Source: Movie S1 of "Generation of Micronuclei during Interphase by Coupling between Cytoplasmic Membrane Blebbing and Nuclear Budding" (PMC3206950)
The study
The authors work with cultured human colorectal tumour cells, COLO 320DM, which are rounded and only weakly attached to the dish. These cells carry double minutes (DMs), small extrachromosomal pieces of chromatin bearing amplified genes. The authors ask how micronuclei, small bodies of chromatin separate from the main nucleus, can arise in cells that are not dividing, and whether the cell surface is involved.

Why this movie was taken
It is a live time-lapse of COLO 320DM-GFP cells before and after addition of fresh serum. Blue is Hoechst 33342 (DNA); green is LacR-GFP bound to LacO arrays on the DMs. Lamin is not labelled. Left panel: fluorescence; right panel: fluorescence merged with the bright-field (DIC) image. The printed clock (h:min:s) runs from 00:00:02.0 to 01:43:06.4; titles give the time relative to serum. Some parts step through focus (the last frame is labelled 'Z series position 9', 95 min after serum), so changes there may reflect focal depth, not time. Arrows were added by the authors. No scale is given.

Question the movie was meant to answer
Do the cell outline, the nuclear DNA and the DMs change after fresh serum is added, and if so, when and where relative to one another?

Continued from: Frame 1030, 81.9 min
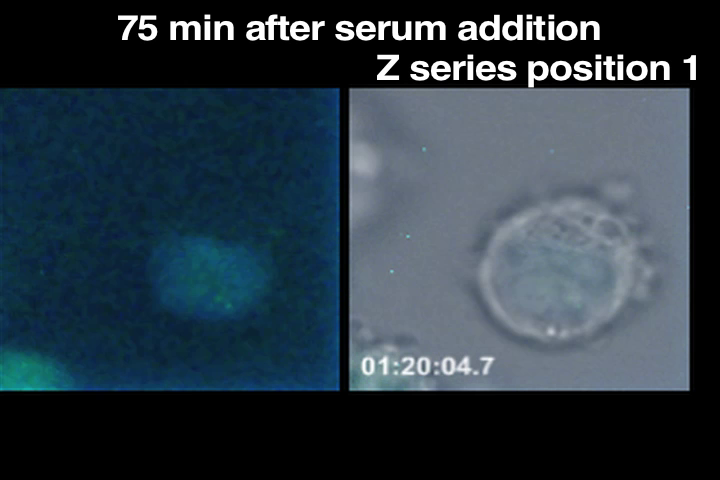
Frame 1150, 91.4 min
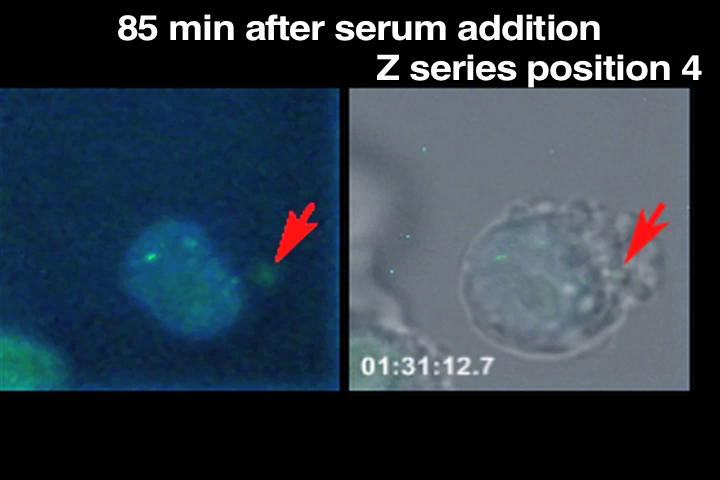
The DM-bearing body survives to 85 minutes after serum, about an hour after it was first seen, which favours a micronucleus or stable bud over a brief nuclear bulge. LacR-GFP marks it at positions 3 to 5 at 75 minutes, answering the doubt left by position 1. At 85 minutes it is compact at positions 2 and 3 and a broader haze at 4, so it lies lower than the 6 and 7 of the 65-minute scan. Body, nuclear long axis and bleb cap have all turned the same way, the body by about 55° round the nucleus since 65 minutes, so the cell has probably rolled.

The body is also farther out than before, about a fifth of a nuclear diameter from the nuclear edge. At position 2, where it is brightest, the gap holds no excess Hoechst or LacR-GFP. This strengthens the case for separation, but a thin bridge could be too faint to detect or lie at another level.

The surface has become more active again: large, crowded lobes cover the flank beside the body, so the calm I described at 75 minutes was local or temporary. The nucleus is flattened or slightly indented toward that blebbing cytoplasm, consistent with compression, yet keeps most DMs and its diffuse interphase chromatin.

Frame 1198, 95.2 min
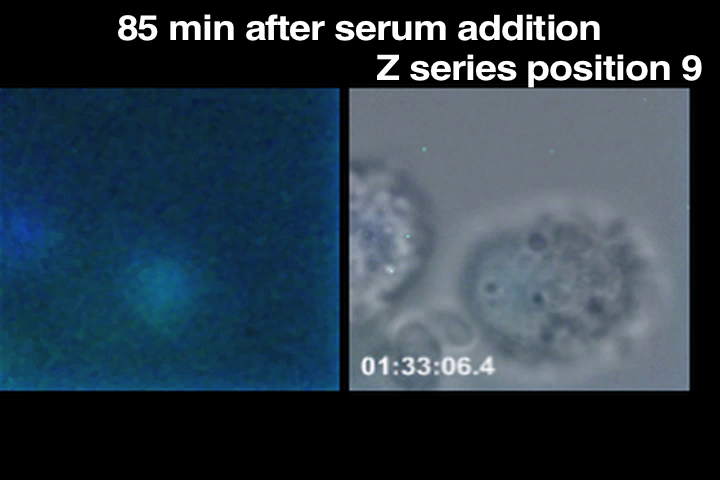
The stimulated cell remains strongly polarised: its nucleus fills one half, while organelle-rich, blebbing cytoplasm fills the other. Focus climbs from position 4 to 9 in under two minutes, so the shrinking Hoechst profile is the nuclear cap, not condensation or DNA loss. The crowded blebs persist through position 8, and at 9 the upper surface still looks lumpy on that side, with dark round bodies that may be vacuoles or blebs seen end-on. The opposite margin is much smoother, so the crown I described at 65 minutes now looks more like a one-sided cap. A locally weak cortex under continuing actomyosin tension would explain this.

LacR-GFP marks the DM-bearing body only as a trace at position 5 and not above, placing it low in the cell; its disappearance is not retraction. The trace nearly touches the nuclear edge, so a bridge remains possible. Other DMs stay inside the nucleus up to about position 7.

The neighbour, also blebbed, now stands apart even at high levels, supporting real separation since 65 minutes.

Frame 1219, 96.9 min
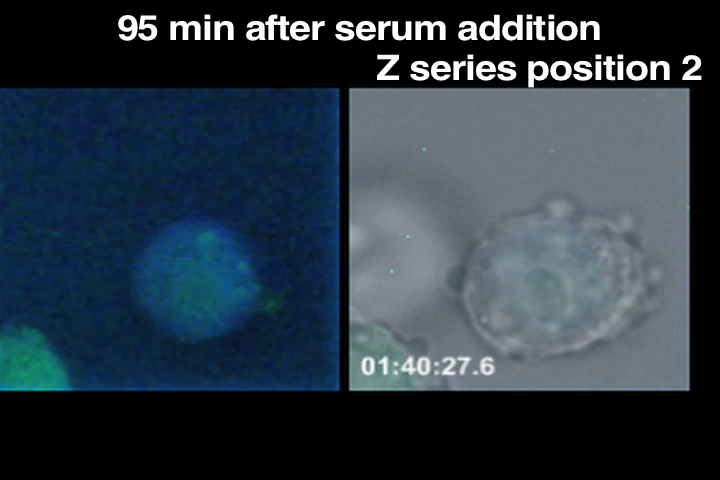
The DM-bearing body probably persists 95 minutes after serum, now very close to the nucleus and perhaps still joined to it. At position 2, where it was compact ten minutes earlier, LacR-GFP marks a dim, slightly elongated body about a tenth of a nuclear diameter outside the nucleus, roughly half its earlier distance or a little more. The nuclear LacR-GFP profile tapers to a corner pointing at it, but the Hoechst profile stays round there. A tether or bud holding LacR-GFP with little packed DNA would fit, as would blur from DMs at the edge, or the body may simply lie against the envelope. Hoechst in it is barely detectable, so little DNA has probably left. At position 1 a small focus sits at the same edge; it could be the body's lower end or another DM.

The nucleus is otherwise round and fills most of the cell's base, without the flattening seen at 85 minutes, so that compression was probably reversible or lies higher. DMs remain inside it.

The surface carries short, finger-like projections and small blebs, mainly beside the body but also elsewhere, instead of the earlier large lobes. Cortical activity thus continues on a smaller scale at these levels.

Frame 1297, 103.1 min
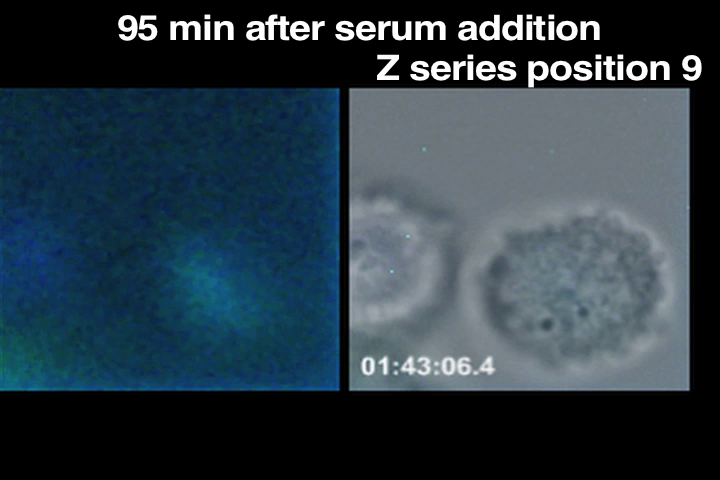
The DM-bearing body remains outside the main nuclear profile 95 minutes after serum, perhaps as a tethered bud rather than a free micronucleus. LacR-GFP marks it as a compact, arrowed focus across a Hoechst-poor gap at positions 3 and 4. At position 6, a faint arm carrying Hoechst and LacR-GFP runs from the nucleus toward it, resembling a chromatin bridge, though blur from below could fill that space. The gap seen at lower levels therefore never proved separation.

The nucleus, round below, is slanted and flattened toward the blebbing cytoplasm at positions 6 and 7, so the compression I thought might have reversed lies higher. Other DMs stay inside diffuse, interphase chromatin; the final haze is the plane leaving the nuclear cap.

Small lobes scallop almost the whole upper margin at positions 8 and 9, so blebbing is less one-sided than I described, and the neighbour blebs too. Overall, surface activity preceded DM displacement without mitosis, consistent with mechanical coupling, but the single tracked case cannot prove cause.

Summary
COLO 320DM cells adhere weakly, so their shape depends largely on the balance between internal pressure and the cortex. Before serum (clock 0–3 min), the first cell was nearly round, with one interphase nucleus containing scattered DMs. Five minutes after serum (clock 10 min), it pushed out lobes and thin flaps, and its body profile was about a quarter smaller, recovering by 15 min. This fits contraction and blebbing plus actin-driven ruffling, probably through Rho and myosin, although neither was labelled; rolling could also narrow the profile. By 25 min, lobes, blebs and a long extension crowded one flank, and the nucleus, nearly round until then, was becoming oval. At about 26 min (clock 31 min), LacR-GFP marked a DM focus just outside the nucleus beneath those blebs. The nucleus was flattest at about 45 min. Blebs continued, with larger lobes returning at 85 min. The DM-bearing body recurred through 95 min, sometimes across a Hoechst-poor gap and sometimes apparently joined to the nucleus. Most DMs stayed inside diffuse chromatin, and no mitosis was seen.

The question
Partly answered. In the first cell the outline changed first: protrusions appeared at 5 min after serum (frame 18.4 min). Nuclear flattening and a DM focus outside the nucleus followed by about 26 min, on the blebbing side (frames 41.5, 49.2 and 51.6 min), and the focus recurred through 95 min (frame 103.1 min). Bulk nuclear DNA stayed in one body. The order and shared side are fairly clear; the cause is not. The exit fell between scans, separation is unproven without lamin, and depth mixes with time. One cell was tracked, without a mock-addition control. A corner cell already had small lobes before serum (frame 7.2 min), so blebbing does not need fresh serum, and handling or illumination of Hoechst-stained cells could contribute.

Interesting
1. The DM body stays beside the nucleus for over an hour. Its Hoechst is only about a fifth to a quarter of the nuclear brightness, partly because so small a body blurs; nuclear blebs in other cells keep about half the nuclear DNA density (PMC11883270). It may be a micronucleus or tethered bud carrying little chromatin besides DMs. Its gap was widest at 75–85 min and narrower at 95, when an arm appeared. I am confident it persists, but unsure of the tether. Labelled lamin and membrane, with rapid high-resolution stacks, would test this; photobleaching a freely diffusing nuclear protein would test continuity.

2. The nucleus flattens toward the blebbing cytoplasm, from about 1.1 times longer than wide to about 1.5 at 45 min, suggesting that pressure or cytoskeletal links load one patch of lamina. Actomyosin through Rho and ROCK can distort and rupture cancer-cell nuclei (PMC5527285). Confidence is moderate, because rolling also changes the profile. Imaging actin and lamin while inhibiting myosin II or disrupting nucleus–cytoskeleton links should separate these explanations.

3. The corner cell's nucleus, domed at first, was pointed at 15 min and carried a necked, Hoechst- and LacR-GFP-positive lobe at 35 min, so nuclear budding may not be limited to one cell. In hydroxyurea-treated HeLa cells many nuclear buds form by protrusion in interphase (PMC2851613). Confidence is low: this cell is cut by the field edge. The other neighbour blebs but has almost no LacR-GFP, so it cannot show whether blebbing without DM exit occurs. Many LacR-GFP-positive cells could be scored for blebbing, peripheral DMs and lamin level before exit.

